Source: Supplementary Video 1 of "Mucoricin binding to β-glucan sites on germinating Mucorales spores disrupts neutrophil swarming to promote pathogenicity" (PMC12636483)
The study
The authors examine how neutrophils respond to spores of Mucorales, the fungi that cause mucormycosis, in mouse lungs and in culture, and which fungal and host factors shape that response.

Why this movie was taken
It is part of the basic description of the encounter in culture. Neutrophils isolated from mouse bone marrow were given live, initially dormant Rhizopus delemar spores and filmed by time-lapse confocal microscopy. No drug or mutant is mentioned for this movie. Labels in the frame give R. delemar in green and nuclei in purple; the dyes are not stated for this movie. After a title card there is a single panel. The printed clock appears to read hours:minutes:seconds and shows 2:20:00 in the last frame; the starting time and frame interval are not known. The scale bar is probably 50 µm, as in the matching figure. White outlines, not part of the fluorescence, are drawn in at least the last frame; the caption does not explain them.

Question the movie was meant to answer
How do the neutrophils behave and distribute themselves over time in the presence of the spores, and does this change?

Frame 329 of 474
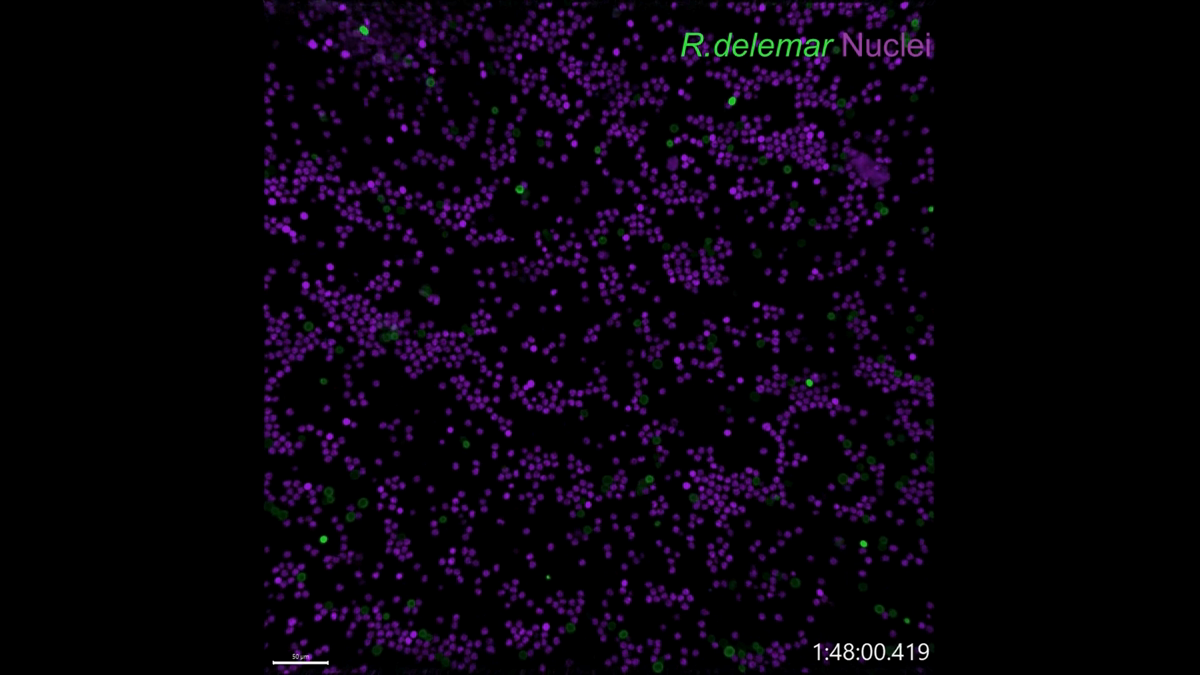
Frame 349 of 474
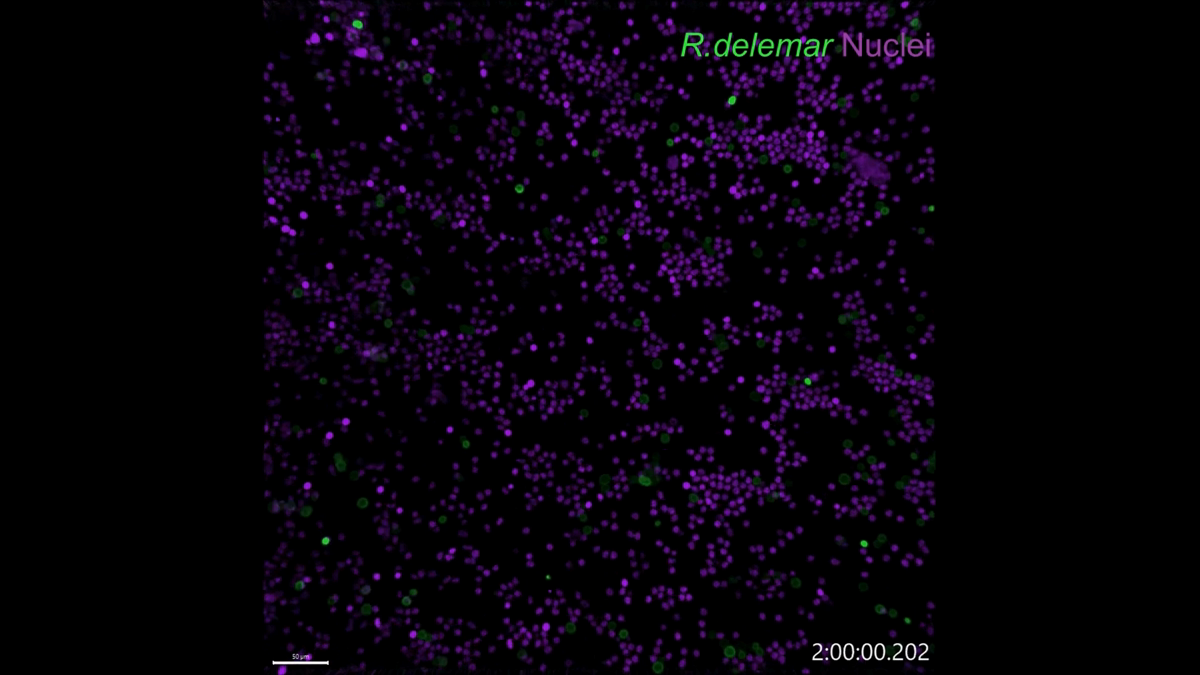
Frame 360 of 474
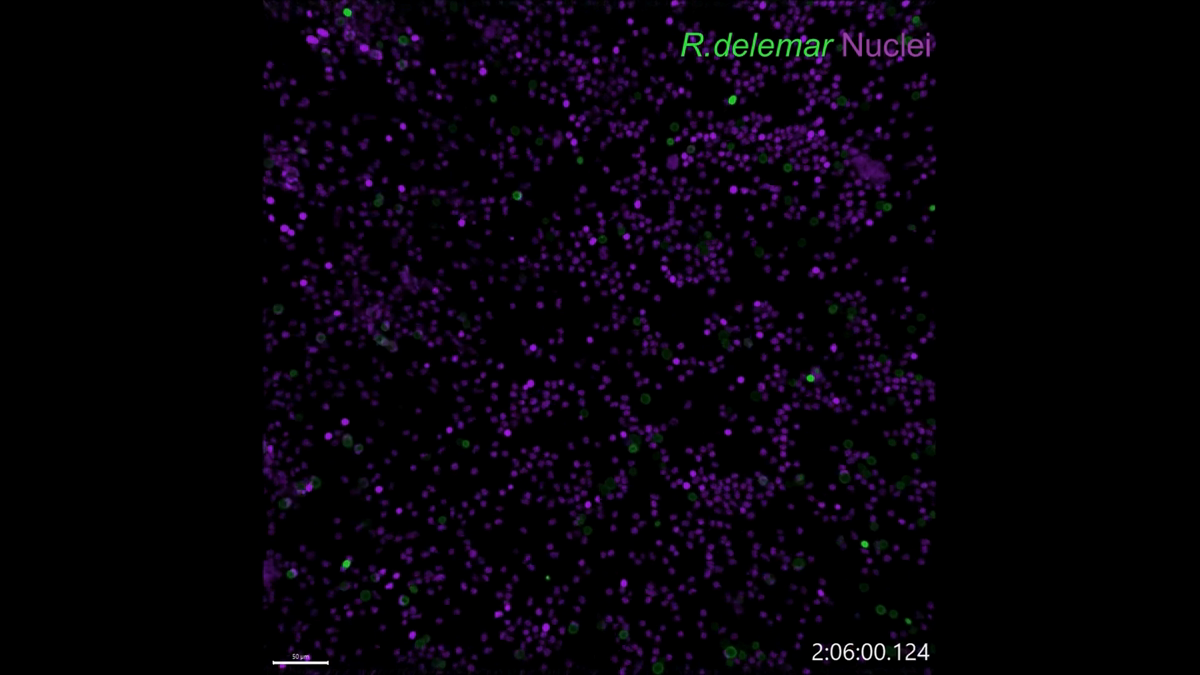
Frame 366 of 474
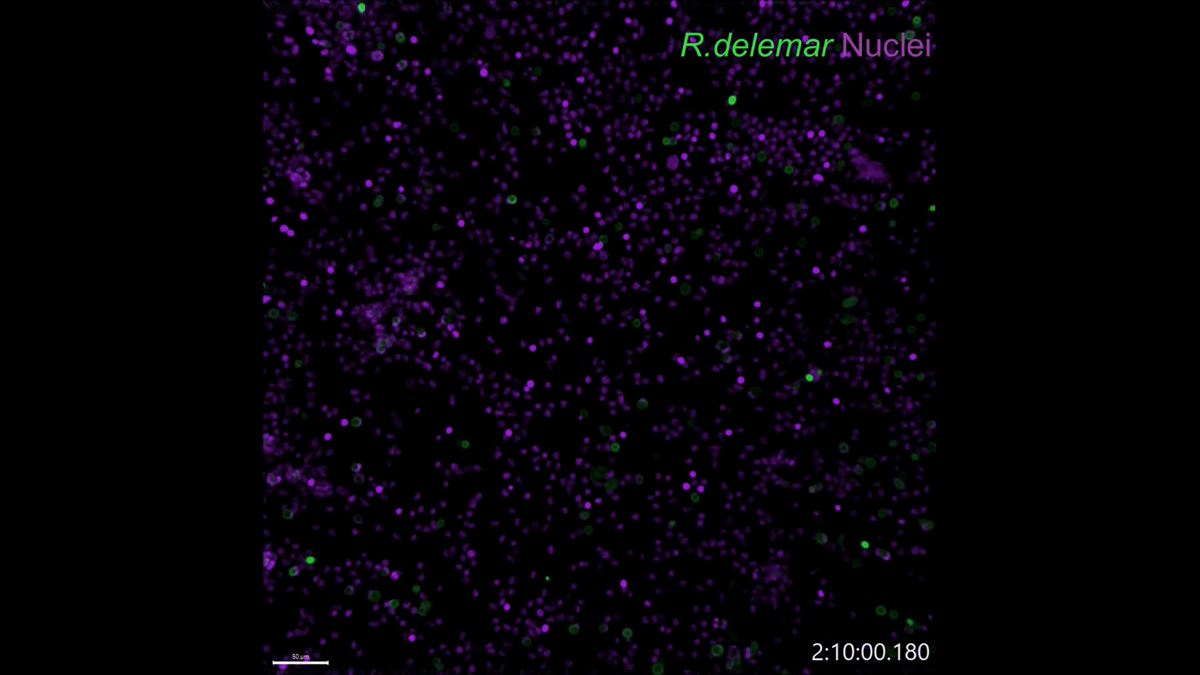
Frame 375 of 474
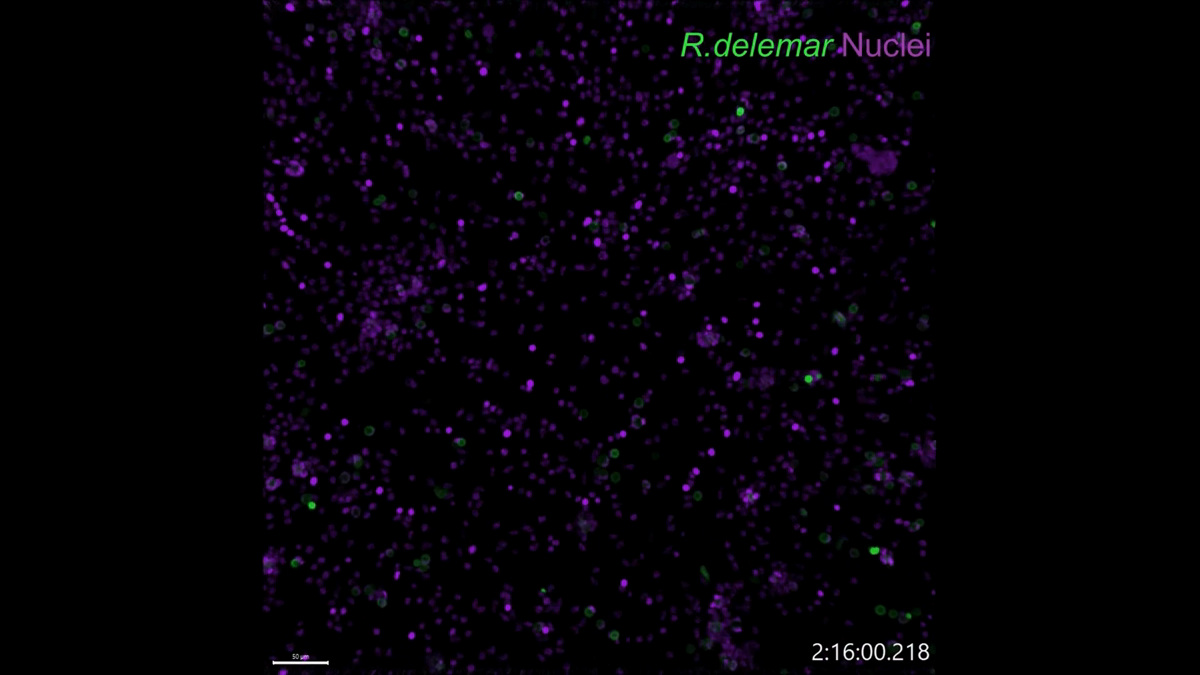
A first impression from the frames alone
A front of neutrophil activation crosses the field faster than the cells usually crawl. Seen: about 112-134 min, packed groups loosen first on one side while the far side stays in place, then the far side breaks up within about 2 min of 126 min. Only about a quarter of nuclei then hold position between images. Earlier notes estimated roughly 45 µm/min. Established: neutrophils typically crawl near 10 µm/min, and leukotriene B4 relays can spread faster. Inference: cells are triggered by a relayed signal rather than by arriving neighbours. A field-wide relay that mobilises cells before they choose foci differs from a swarm simply growing around one target. The patchiness also allows a shared delay set by synchronous spore swelling.

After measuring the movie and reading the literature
Neutrophils wake in order across the dish
In one film of resting mouse neutrophils among swelling fungal spores, one patch about 160 µm in radius starts moving within about four minutes and spreads no further for some ten minutes, and later the whole layer starts moving, in order across the near half of the field and almost together across the far half.

Neutrophils swarm when the first cells to meet a large target call in others, and the call can be relayed. The first reader saw resting neutrophils loosen in order across a field of Rhizopus spores and proposed such a relay. The order is real, in one field. The relay is untested: no inhibitor, calcium reporter, spore-free field or faster movie exists here, and the two other movies cannot serve.

I counted nuclei that leave their place between two-minute images. At 116-118 min, 260 of 508 had moved in the left quarter but only 34 of 400 in the right. The right side dips from 118 min and gives way at 126-128 min (271 of 394). Nuclei that never move stay compact on every side, drift is negligible, and there is no bulk flow, so this is not a focus or stage artefact.

The claim of one fast front is too wide. A single fit gives 49-55 µm/min, but two speeds fit clearly better: about 26-39 µm/min in the left half, and no measurable slope in the right. The left-half speed is at most about twice the crawl speed used for human swarming, 18 µm/min. A gradient in a shared swelling clock remains nearly as likely as a relay, although onset does not follow local spore area or cell density. I withdraw a test that seemed to show several origins: noise on a smooth gradient gives as many early points.

The better case for a relay is an earlier event the reader did not list. At 96-98 min, 20 of 66 nuclei within 60 µm of a spore group had moved, with a small inward bias. In the next interval 171 of 294 moved out to 160 µm, but only 6 of 119 in the 40 µm beyond. No comparable patch occurs in nine quiet control steps. The edge holds for about ten minutes while a cluster forms; many outer cells settle again. This is one event, and the late front is not shown to start from it.

The paper reports only clustering at about two hours. Figure 2A shows a small crop, apparently the late side, so neither event is visible. Figure S4 shows endpoints.

The kind of event is known: calcium waves in human neutrophils on Candida reach 334 µm across and end within three minutes. What is new is the setting and the read-out: mouse cells, Rhizopus spores, nuclear motion, once. Receptor block with 10-second imaging and a spore-free field would decide.

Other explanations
1) Shared or independent onset set by spore swelling, with a left-right gradient of temperature, medium or spore age (late order 0.4; early disk 0.15). For: right half nearly synchronous. Against: a sharp-edged disk; onset does not follow local spore area (rho 0.17-0.21, p 0.10-0.20), cell density (rho -0.13, p 0.30) or distance to final clusters (rho 0.10, p 0.44); spore areas similar left, middle, right. Residual onsets still cluster weakly after the two-speed fit (Moran 0.17, p 0.03), but in the right half alone clustering is not significant (p 0.085). 2) Focus, drift or tilt (0.03). Against: drift at most 0.4 px over the last 28 steps; 95 immobile nuclei stay equally compact on all sides. 3) Flow or sliding sheet (0.03). Against: mostly zero block displacement outside mobilised patches and no net velocity above 0.6 µm per step. 4) Swarm growing only by arriving cells (0.04). Against: cells 100-160 µm away (61/153) moved within 2-4 min of the first clear movement. Photodamage is not excluded.

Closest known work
Nearest: PMC12256248 (opened): human neutrophils on Candida hyphae; initial calcium waves spread to a mean diameter of 334 µm in 3 min or less, then end or are overtaken by secondary waves (9 waves measured for diameter). Same: size (disk here about 320 µm across), speed of spread, arrest. Differs: calcium reporter, human cells, hyphae. Left as new: the same kind of bounded event in mouse neutrophils with Rhizopus spores, seen by nuclear motion, once. PMC7781602 (opened): relay model of human swarming on zymosan, about 1.7 µm/s (102 µm/min) with cells at 0.3 µm/s (18 µm/min). Same: front faster than cells; here 26-39 µm/min in the left half, which is only about 1.4-2.2 times that crawl speed, so speed alone is weak evidence. PMC11461132 (Strickland 2024, self-extinguishing relay waves): could not be opened; known only by citation. PMC7372224 (opened): zebrafish calcium and LTB4; background. Rhizopus swarming search returned no wave paper.

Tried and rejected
Withdrawn: my earlier use of five local onset minima as proof of several origins. A plane or two-speed gradient plus shuffled noise gives about 7 (95% 4-10), so five is no evidence. Rejected: one constant-speed front. Image-correlation onset: 44 µm/min but R2 only 0.30, many tiles undefined. Single-nucleus chaining: many early breaks, rho with x only 0.27. Predictors spore area, density, distance to clusters: none raw; distance to clusters reaches rho 0.32, p 0.01 only on plane residuals, uncorrected for multiple tests. Net drift of cells toward the origin in the late front: not found; matching within 9 px loses faster cells, so crawl speed was not measured here. Other movies: unusable.

